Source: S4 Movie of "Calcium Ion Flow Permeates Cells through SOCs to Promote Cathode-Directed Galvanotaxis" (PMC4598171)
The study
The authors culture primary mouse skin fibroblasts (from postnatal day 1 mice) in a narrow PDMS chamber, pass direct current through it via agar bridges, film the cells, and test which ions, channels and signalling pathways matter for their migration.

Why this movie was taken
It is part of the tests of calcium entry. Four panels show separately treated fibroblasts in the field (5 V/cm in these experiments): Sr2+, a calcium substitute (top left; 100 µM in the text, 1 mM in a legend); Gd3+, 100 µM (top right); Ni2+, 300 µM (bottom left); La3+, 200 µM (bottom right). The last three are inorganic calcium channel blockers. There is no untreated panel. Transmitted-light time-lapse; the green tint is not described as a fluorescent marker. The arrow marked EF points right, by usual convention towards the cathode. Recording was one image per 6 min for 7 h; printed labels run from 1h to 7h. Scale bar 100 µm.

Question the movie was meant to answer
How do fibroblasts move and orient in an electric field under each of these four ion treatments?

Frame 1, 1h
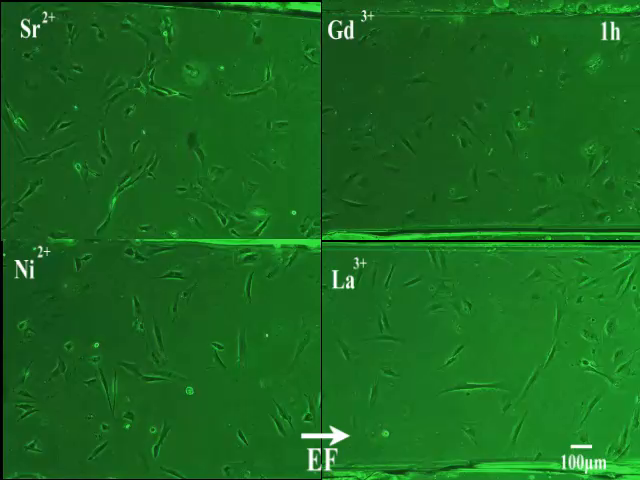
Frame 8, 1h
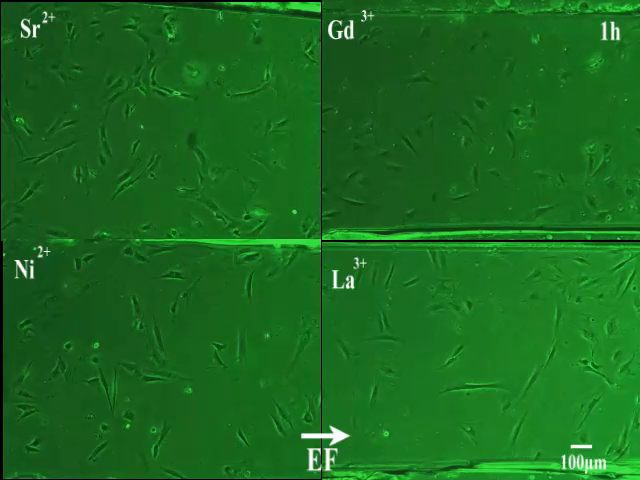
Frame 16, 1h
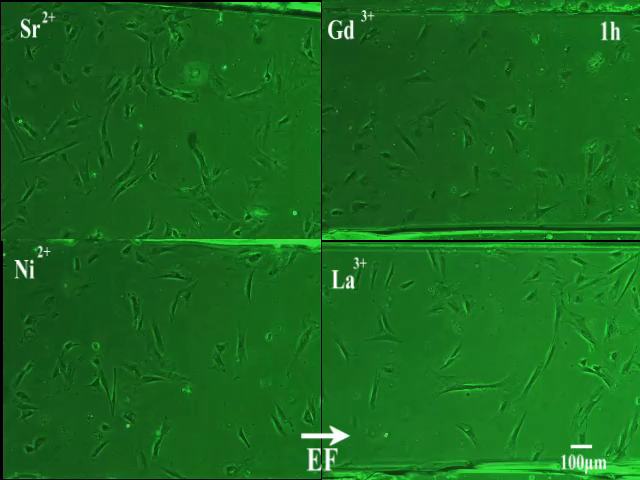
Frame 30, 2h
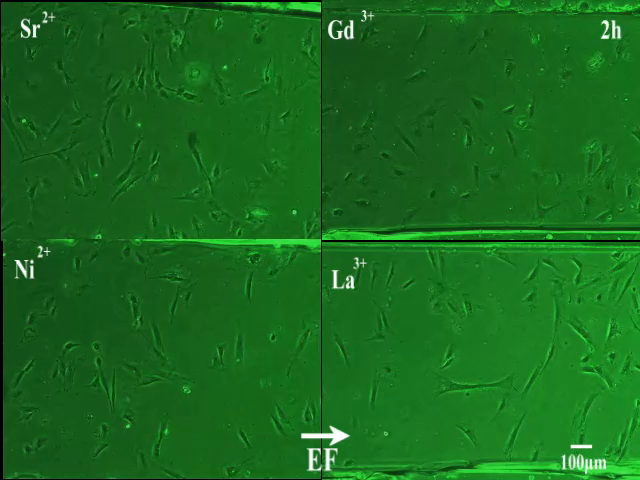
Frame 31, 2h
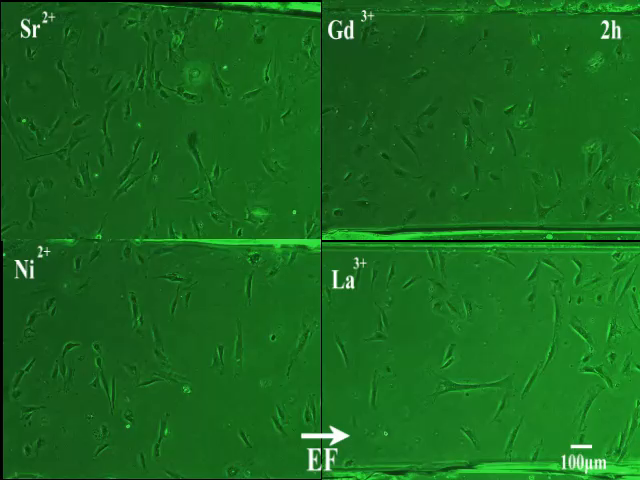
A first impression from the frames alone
Turning across the field survives Gd3+, Ni2+ and La3+, but clear cathodal travel occurs only with Sr2+. Seen: cells start with mixed axes and end mostly perpendicular to the field in every panel, while only Sr2+ cell bodies shift clearly towards the cathode (about 9 µm/h against 0–1.5 µm/h in the notes). Inference: the axis response and the direction response have separable machinery, and blocker-sensitive ion entry matters mainly for the second. An equally simple alternative is that the blockers reduce crawling in general, so guidance has no movement to act on.

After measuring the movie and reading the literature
Blocked fibroblasts still turn but barely travel
In one filmed chamber per treatment, skin fibroblasts given metal-ion calcium-channel blockers still turned to lie across an electric field but mostly lost their drift towards the cathode, which the source paper itself already states.

The test that would decide the mechanism, the same blockers without a field, is not in these files; cause is therefore untested here.

Fibroblasts in a direct-current field do two things: they turn their long axis across the field and they crawl to the cathode. The first reader saw that metal-ion calcium-channel blockers spare the first and nearly abolish the second.

The pixels agree for the four chambers filmed. At frame 159, 60/64 elongated bodies in Sr, 35/41 in Gd, 35/40 in Ni and 41/45 in La lie more than 60° from the field axis, against 5/24, 7/21, 11/30 and 11/32 at frame 3. Blocked cells get there more slowly. Tracked points in Sr drift to the cathode at 13.5 then 7.4 µm/h; the blocker panels lie between -1.5 and 2.6. Ni early and Gd late keep a small drift. Among faster points, 49/50 go to the cathode in Sr, but 13/19 in Gd, 17/23 in Ni and 9/24 in La. Walls are steady and an injected drift is recovered.

Is it lost direction or lost movement? Both measures fall: paths are about 5-7.5 µm/h under blockers against 17-21 in Sr. Two results limit what this means. Still debris gives apparent paths up to 4.7, so La and late Ni are near the floor of the method. And Fig 2 shows cells without any field at about 8 µm/h net, well below cells in the field. A cell that no longer reads the field would therefore also be slower than a Sr cell. I favour a mixed deficit, at only about 50%, with loss of sensing at normal basal crawling next at 35%. Pure loss of motility is less likely: SKF96365 cells in S5 are about as slow as Gd cells, yet 24/28 of their faster points go to the cathode.

The turning response shows in all 9 panels measured in S1, S5 and S6, though only partly in four of them.

The finding is already in the source paper. Its Discussion says that with calcium chelated or channels blocked, fibroblasts still reorient perpendicular to the field, cites S4 and S5, and proposes a mechanism not subject to calcium flow. Fig 4 plots the lost vector speed and direction. The text's statement that La, Gd and Ni did not inhibit mean speed conflicts with Fig 4's stars against the field control, unless the no-field level is meant. The nearest other paper, on osteoblast-like cells, reports calcium-dependent guidance and calcium-dependent elongation. What is left as new is only counts for a result the authors already describe.

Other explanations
1. Loss of field sensing for direction and speed-up, with normal basal crawling (about 35%). For: Fig 2 no-field speed and Gd in Fig 4; the text says mean speed was not inhibited. Against: La and Ni are below the no-field bar in Fig 4; net speeds here (4.0-6.4 µm/h) are lower still, though methods differ; turning persists, so not all field sensing is lost.
2. Pure motility loss with intact guidance (about 13%). For: paths are near the jitter floor in La and Ni late; small cathodal drifts remain. Against: 2-APB points are slower than nifedipine ones yet 23/26 and 35/36 of faster points go to the cathode; in La only 5/14 and 4/10 do. But 2-APB paths (10.7 and 10.6) are longer than in the metal-ion panels, so the comparison is imperfect; SKF96365, with paths close to Gd, keeps 11/12 and 13/16.
3. Drift or flow in the Sr chamber (about 1%). Against: steady walls.
4. Turning unrelated to the field (about 1% in the field-free sense of wall guidance or spreading). Against: walls run along the field; untreated S1 turns too; not closed without a no-field movie.
5. Metal-ion effects other than channel block, for example surface charge or toxicity: not testable, and compatible with any of the above.

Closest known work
PMC4598171 (source, opened): same observation and same inference of a reorientation mechanism apart from calcium flow; only axis counts and path lengths for this movie are added here.
PMC2702840 (opened in passages), nearest other paper: osteoblast-like cells at 5 V/cm turn across the field and migrate; without calcium, directed migration is lost. It differs because elongation and protrusion there are headed calcium-dependent.
PMC3739739 (opened in passages): names electrotaxis and electro-alignment as two responses; no calcium block.
PMC6920109 (opened in passages): osteoblast migration speed with Ni, Mg and 2-APB; Ni (50 µM) did not alter speed there; no matching alignment result seen in the passages.
PMC6679393 (abstract only): speed and directionality regulated separately in Dictyostelium electrotaxis.

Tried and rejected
Loose-seed tracking included halos and background; replaced by a cell-body filter after the overlay, same ordering. Stage drift rejected. My first claim, that halved paths show damaged crawling at about 70%, was lowered after Fig 2 showed a no-field speed near the blocker values and debris gave a jitter floor near the La and late Ni paths. The early anode-ward La drift (-1.5; 10 anodal against 4 cathodal beyond 5 µm/h) is reported but not claimed: it vanishes in the late half and may come from cells turning.

